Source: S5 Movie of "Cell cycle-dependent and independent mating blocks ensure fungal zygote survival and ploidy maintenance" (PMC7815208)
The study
The authors film mating fission yeast (Schizosaccharomyces pombe) starved of nitrogen, and test what the meiosis regulators Mei3 and Mei2 do after two gametes fuse into a zygote.

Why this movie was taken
It tests the role of the formin Fus1, which organises actin for cell fusion, in zygotes. All cells lack mei3 and mei2. DegGreen is an artificial degron meant to destroy GFP-tagged proteins; DegRed is meant to destroy mCherry-tagged ones. Rows are crosses: top, both partners Fus1-GFP with DegRed; middle, both Fus1-mCherry with DegGreen (in these two the degron does not match the tag); bottom, Fus1-GFP DegRed x Fus1-mCherry DegGreen, so matching degron and tag meet only after fusion. Columns: DIC; GFP (green); mCherry (magenta). Depending on the row, green or magenta reports tagged Fus1, over cell background. Yellow outlines and arrowheads were added by the authors. Wide-field microscopy on agarose pads; printed clock 00:00 to 12:00 hr:min, 74 frames, so about 10 min apart. Scale bar 5 µm.

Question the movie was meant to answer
What happens to the Fus1 signal and to the cells during and after mating, and does it differ between the three crosses?

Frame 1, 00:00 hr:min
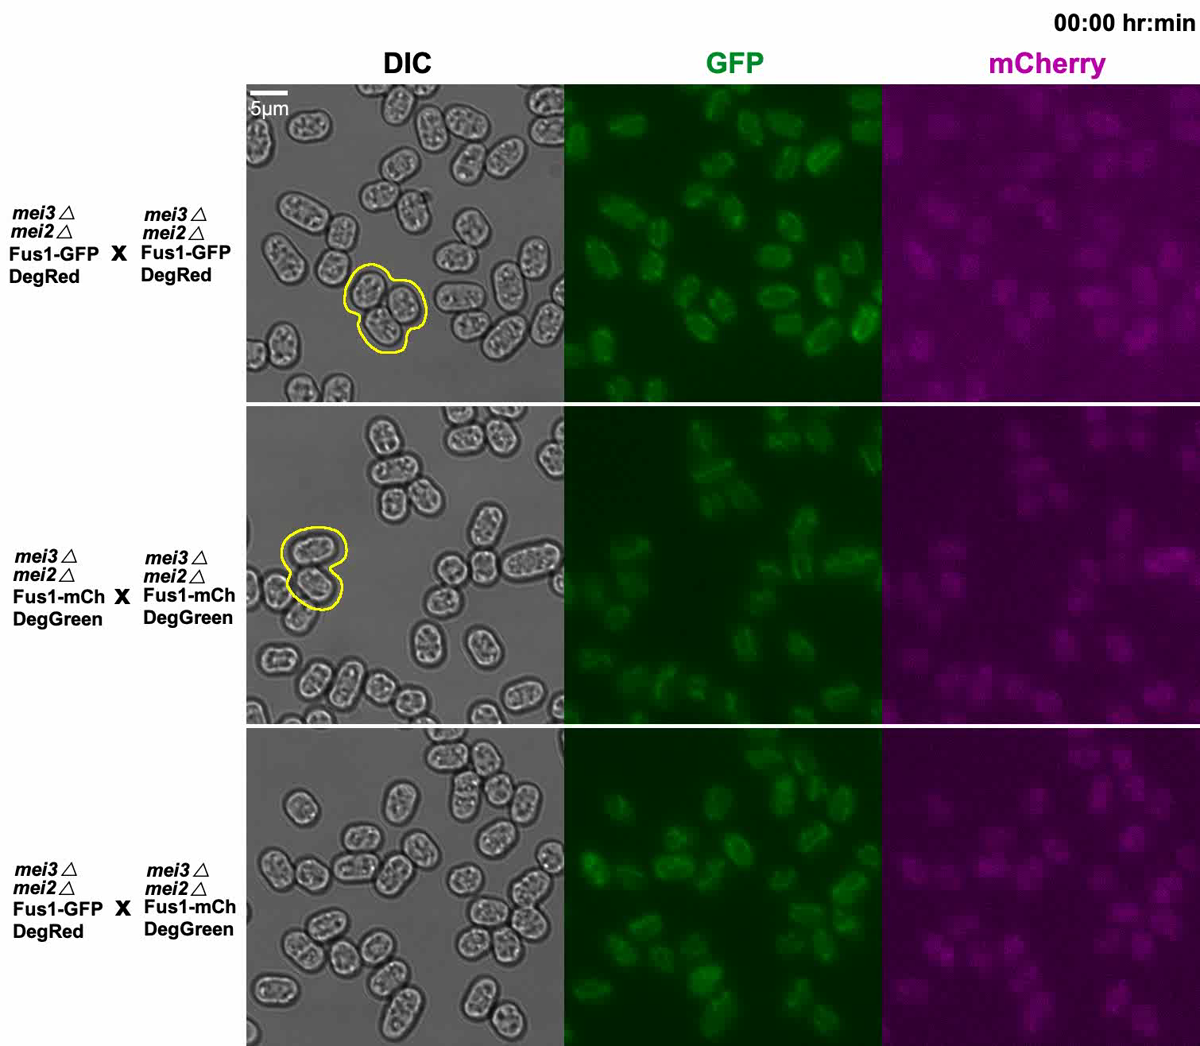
These starved fission yeast cells are still unfused: most are short, rounded gametes that have not visibly committed to partners, while two in the bottom cross still carry a septum and are finishing division. Nitrogen starvation is known to stop division and switch on mating: P and M cells exchange pheromones, polarise toward each other and induce Fus1. This formin nucleates actin filaments into a focus at the contact site, concentrating delivery of wall-digesting enzymes there until the two cells join (PMC9671092). Normally, Mei3 and Mei2 then act in the zygote to drive meiosis and to stop it mating again. Without them, zygotes cannot take that route, so the cross can ask whether a zygote uses Fus1 for further fusions. In the bottom cross, each partner's degron meets its target only after cytoplasms mix, so Fus1 should be available for the first fusion and lost afterward; the upper crosses control for tag and degron.

Now many cells touch, including the outlined trio and pair, but each keeps its own wall, with no mating projections or open necks. No cell shows a clear Fus1 focus at a contact. The diffuse GFP signal also appears in the middle cross, which has no Fus1-GFP, and its streaks there are probably autofluorescence, perhaps mitochondrial. The faint mCherry is likewise mostly background, so Fus1 is probably not yet strongly induced.

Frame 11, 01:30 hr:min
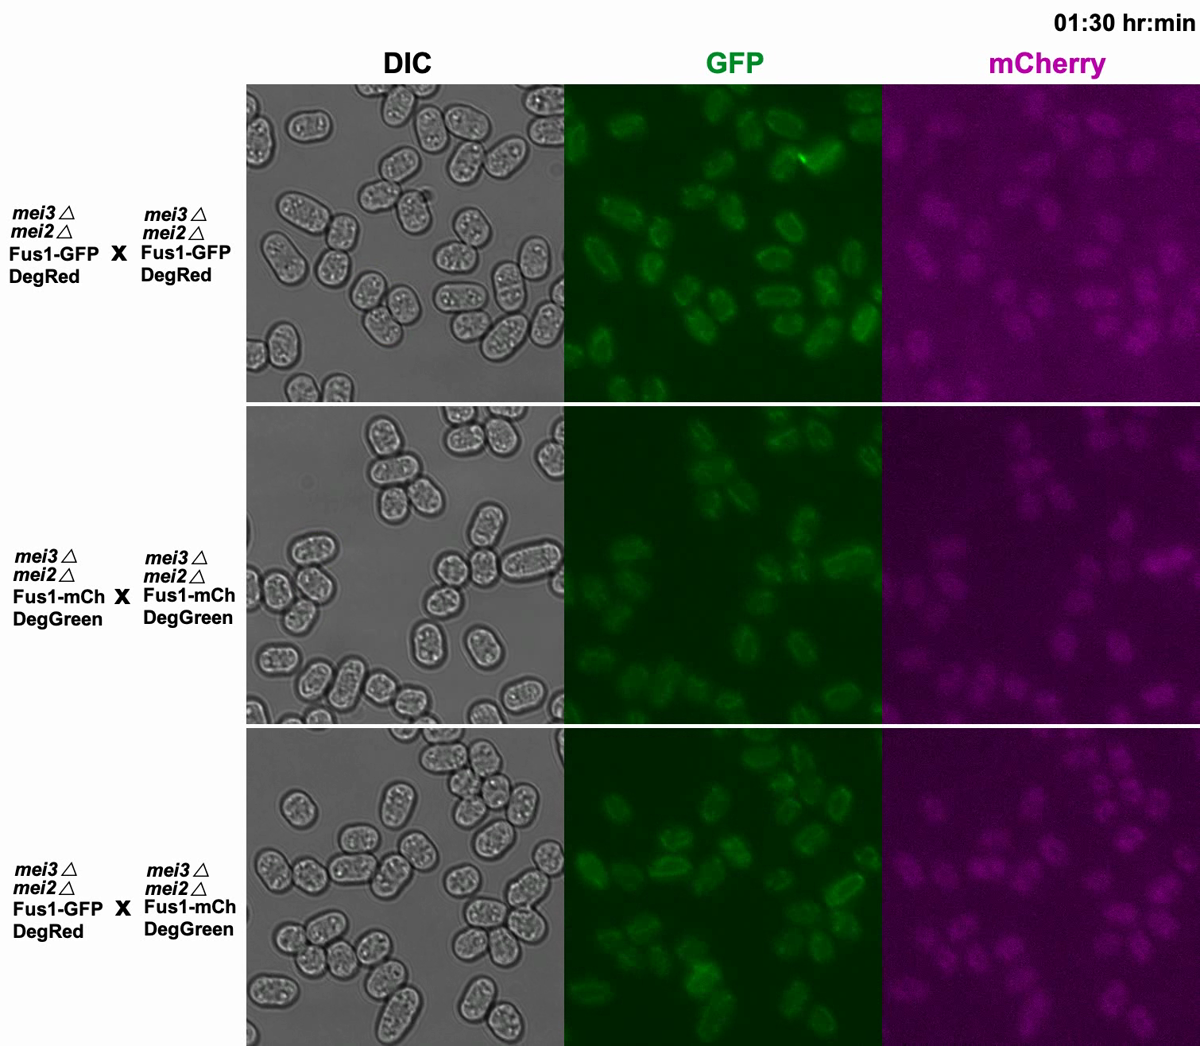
The first gametes are now moving from pheromone exchange to building a fusion site. In the top cross, one touching pair gathers Fus1-GFP into a compact spot from about 01:10, where one cell's tip meets its neighbour. One partner's cell body is also brighter, probably because it has induced more Fus1. The formin is probably nucleating the actin focus that directs wall-digesting enzymes to this contact, but the pair shows no open neck, so the wall between them probably still stands.

In the bottom cross, a few cells now stand out in diffuse GFP beside dimmer neighbours, one about two to three times brighter above background than the cell it touches. These are probably Fus1-GFP parents responding to pheromone, while the dim ones would include the Fus1-mCherry parents; none has a clear focus yet.

Most other cells, including the trio and pair outlined at the start, remain unfused, and Fus1-mCherry shows no clear focus, so mating is not synchronous. The two septated bottom-cross cells have each separated into daughters by 01:20, so starved cells are still adding new gametes. With no zygotes yet, the degrons remain untested.

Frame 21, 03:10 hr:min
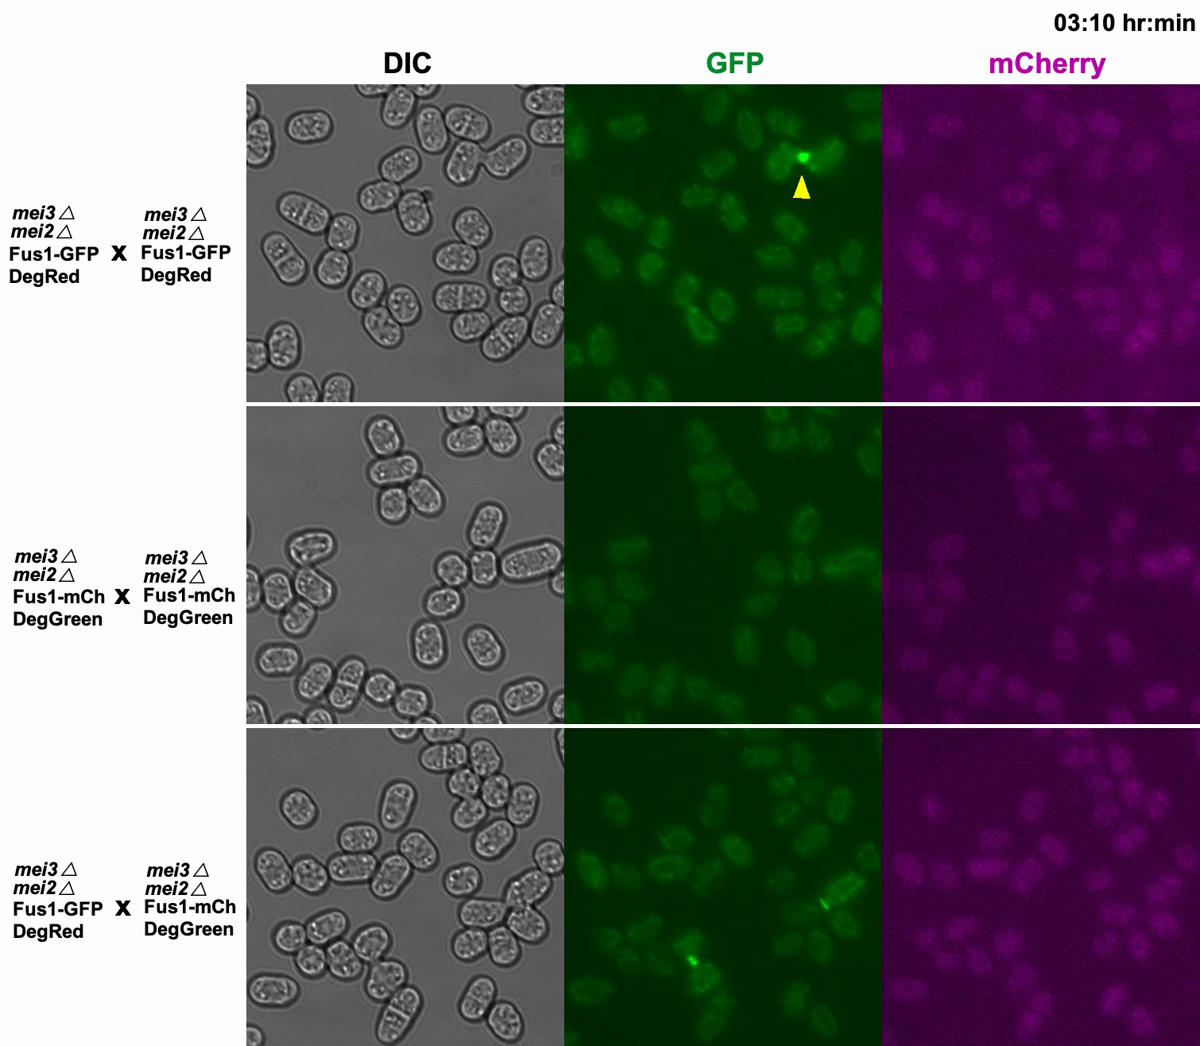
The first bottom-cross pair has probably just fused, while the top-cross pair is still building its contact. In the bottom cross, one contact's faint Fus1-GFP accumulation, present by about 02:40, becomes a bright compact spot at 03:10. In the same ten minutes the dim partner's cell body nearly doubles in GFP and the bright partner's falls by about a quarter, as expected if Fus1-GFP has begun to flow from one cytoplasm into the other. Fus1 therefore assembles before the matching degron is met, and the focus is brightest as mixing begins. At a second contact, Fus1-GFP forms a bar across one cell's tip; its partner stays dim, so that pair is still separate.

In the top cross, both partners now taper into one another, and Fus1-GFP has condensed from a slanted streak into a brighter, rounder focus where they meet. The initially dimmer partner has also brightened, either by inducing its own Fus1 or through early mixing; the neck does not settle which. In the middle cross, one pair is reshaping toward each other, though no Fus1-mCherry focus is clear.

Elsewhere, septa have formed in several cells of all three crosses, so starved cells are still finishing division, probably into the small G1 cells known to mate.

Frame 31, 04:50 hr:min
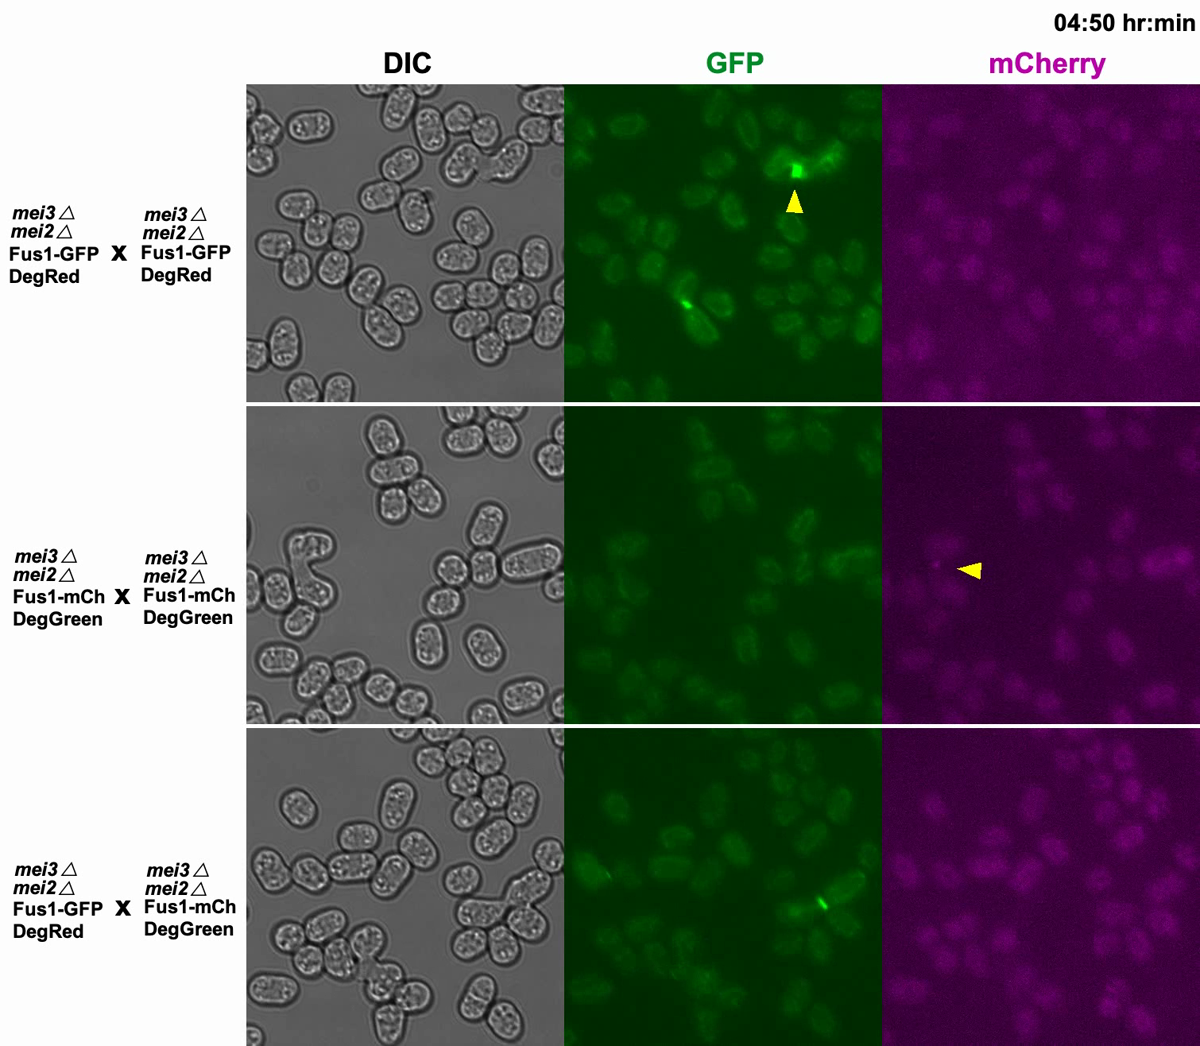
The first pairs are now zygotes, and the crosses begin to diverge. In the bottom cross, the pair that mixed near 03:10 keeps a bright Fus1-GFP focus until about 03:40, holds only a trace at 04:00 and none by 04:20. Both halves fade together, and the pair's total GFP falls by more than a third, which dilution alone does not explain; DegGreen is probably destroying Fus1-GFP. The zygote's neck nevertheless begins to bulge sideways from about 04:40. The pair with the bar-shaped focus seems to be mixing only now: its dim partner more than doubles in GFP at 04:50 while the bright one drops.

The matched-tag top cross behaves differently: the pair's cell bodies stay bright, and its Fus1-GFP focus persists at full strength as a broader patch, shifted slightly toward one partner. With the neck now open, Fus1 outlasts fusion. In the middle cross, the bent pair joins by about 04:00, and a faint Fus1-mCherry spot appears in its neck from about 04:20. Because it follows the join, it more likely prepares another site than completes this fusion.

Fus1-GFP is also concentrating at a second top-cross contact, still unfused. Septated cells have meanwhile separated, adding potential gametes.

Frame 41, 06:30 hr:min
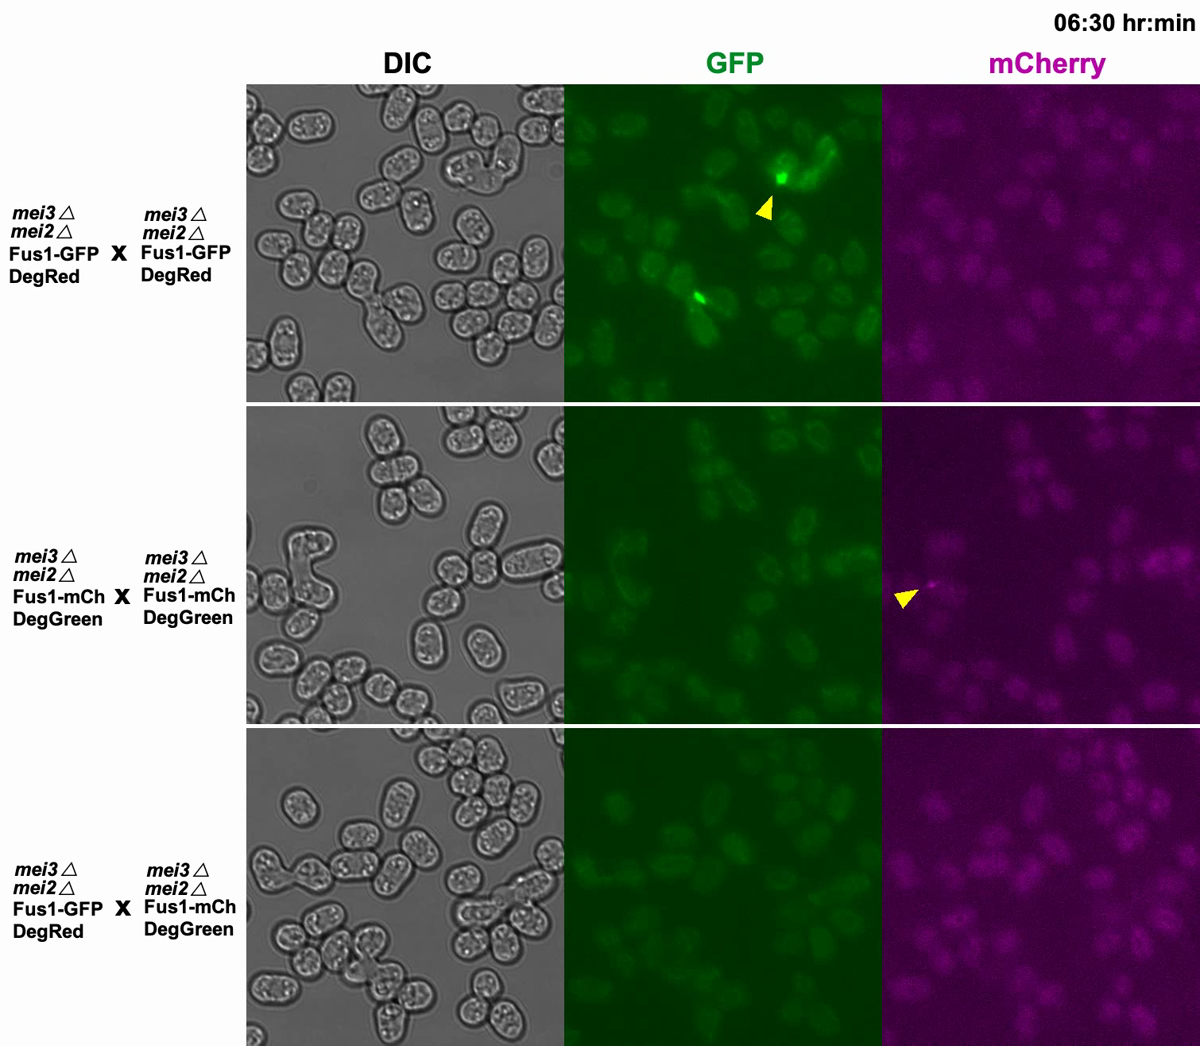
Control zygotes are rebuilding Fus1 foci after fusion, as if seeking another mate, while matched-degron zygotes lose theirs yet keep growing. In the top cross, the first zygote's Fus1-GFP focus has travelled away from its open neck along one partner's cortex. The second pair also joins: its focus spreads out from about 05:50, then condenses again by 06:30 beside the new neck, facing an adjacent cell. The middle zygote's Fus1-mCherry spot vanishes near 05:20, then reappears by 05:40 on the side facing a neighbour. This favours preparation for re-mating, though no second fusion is visible.

In the bottom cross, the remaining bright Fus1-GFP focus is gone by 05:50. A third pair builds a weaker one, passes GFP to its dim partner at about 05:40 and loses the focus by 06:20. Because a control focus also disperses briefly at fusion, the failure to reassemble, together with the loss of about half of each older pair's total GFP, is the better sign that DegGreen is removing Fus1-GFP.

Even so, the first bottom-cross zygote pushes out a rounded lobe beside its neck from about 05:10, and the second starts one at about 06:00. Polarised growth evidently continues without a visible Fus1 focus, so the degron has not stopped the whole mating response.

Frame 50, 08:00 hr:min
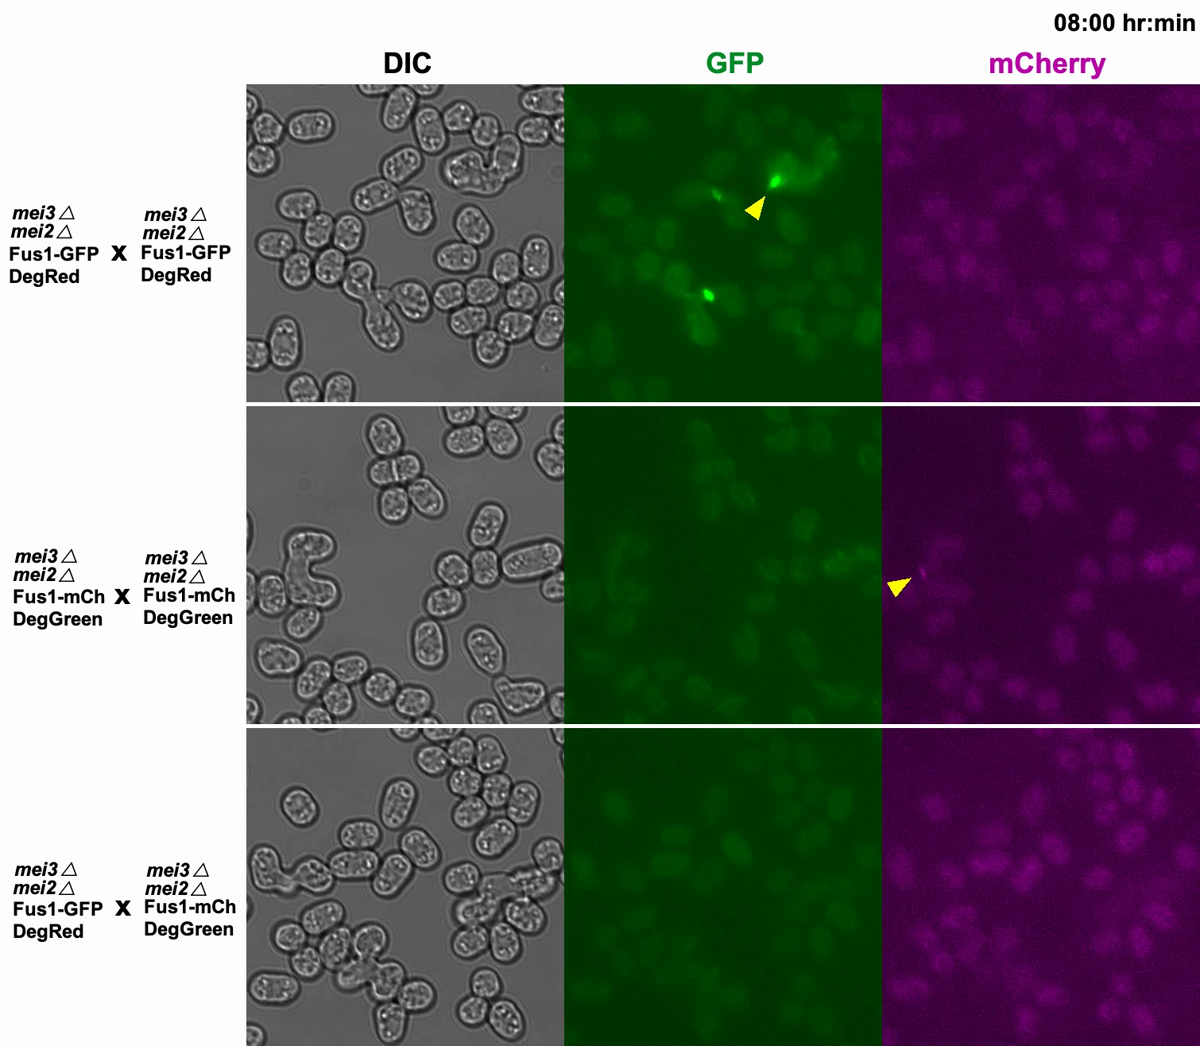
Control zygotes are still seeking another partner, maintaining or rebuilding a Fus1 focus well after fusion. In the top cross, the first zygote's Fus1-GFP focus persists and shifts to the outer edge of one lobe, probably making it a site of directed growth. The second zygote pushes a short projection out beside its neck, with the bright focus at its tip against the third cell, which tapers to meet it; no second opening is visible. The middle zygote's Fus1-mCherry spot fades by about 07:10, then returns by 07:50 farther along the cortex. Such disassembly and relocation would suit a polarity site exploring for pheromone, as the Cdc42 patch of mating gametes does (PMC6070293), though a faint spot can also slip out of focus.

Ordinary mating continues too: another top-cross pair assembles a Fus1-GFP focus from about 07:10 as its tips converge, and a middle-cross cell projects toward a neighbour until their tips meet.

Bottom-cross zygotes show no new focus, strengthening the case for sustained Fus1-GFP removal. They are not passive, however: two lengthen the lobes that began beside their necks, the larger pressing on a single neighbouring cell. Fus1-mCherry loss remains unproven there, having never formed a clear focus.

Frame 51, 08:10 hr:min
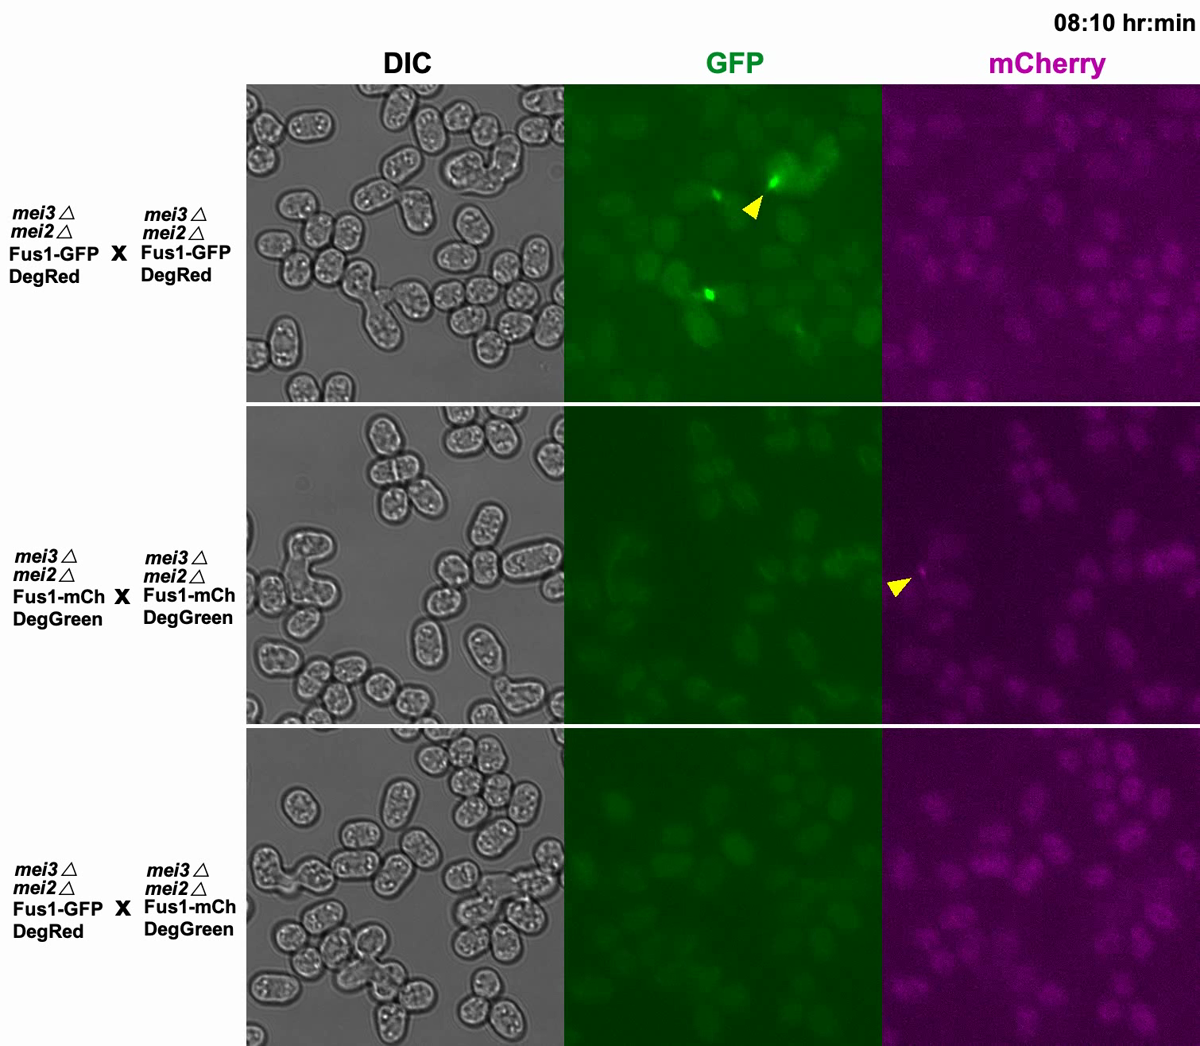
The control zygotes keep their post-fusion Fus1 sites with little change over these ten minutes. In the top cross, the first zygote's Fus1-GFP focus stays on the outer edge of its lobe. The second zygote's focus stays bright and compact, flattened across the tip of its projection where it meets the third cell. Fus1 is probably concentrating wall digestion at that contact. Whether the polarity site has locked onto this partner cannot be judged from so short an interval. No opening is established and the third cell's body remains dimmer than the zygote's, so their cytoplasms are probably still separate. The middle zygote's faint Fus1-mCherry spot also keeps its position.

Unmated gametes continue to enter the pathway. The later top-cross pair retains its focus, and a barely visible Fus1-GFP spot in a neighbouring cluster has become slightly clearer, possibly an early fusion site. The whole top row brightens in both fluorescence channels, including outside the cells, so the rise in diffuse signal there is not Fus1 induction.

Bottom-cross zygotes still form no focus in either channel, as expected if the degrons are keeping Fus1 low, although their lobes remain extended; this adds only one more time point.

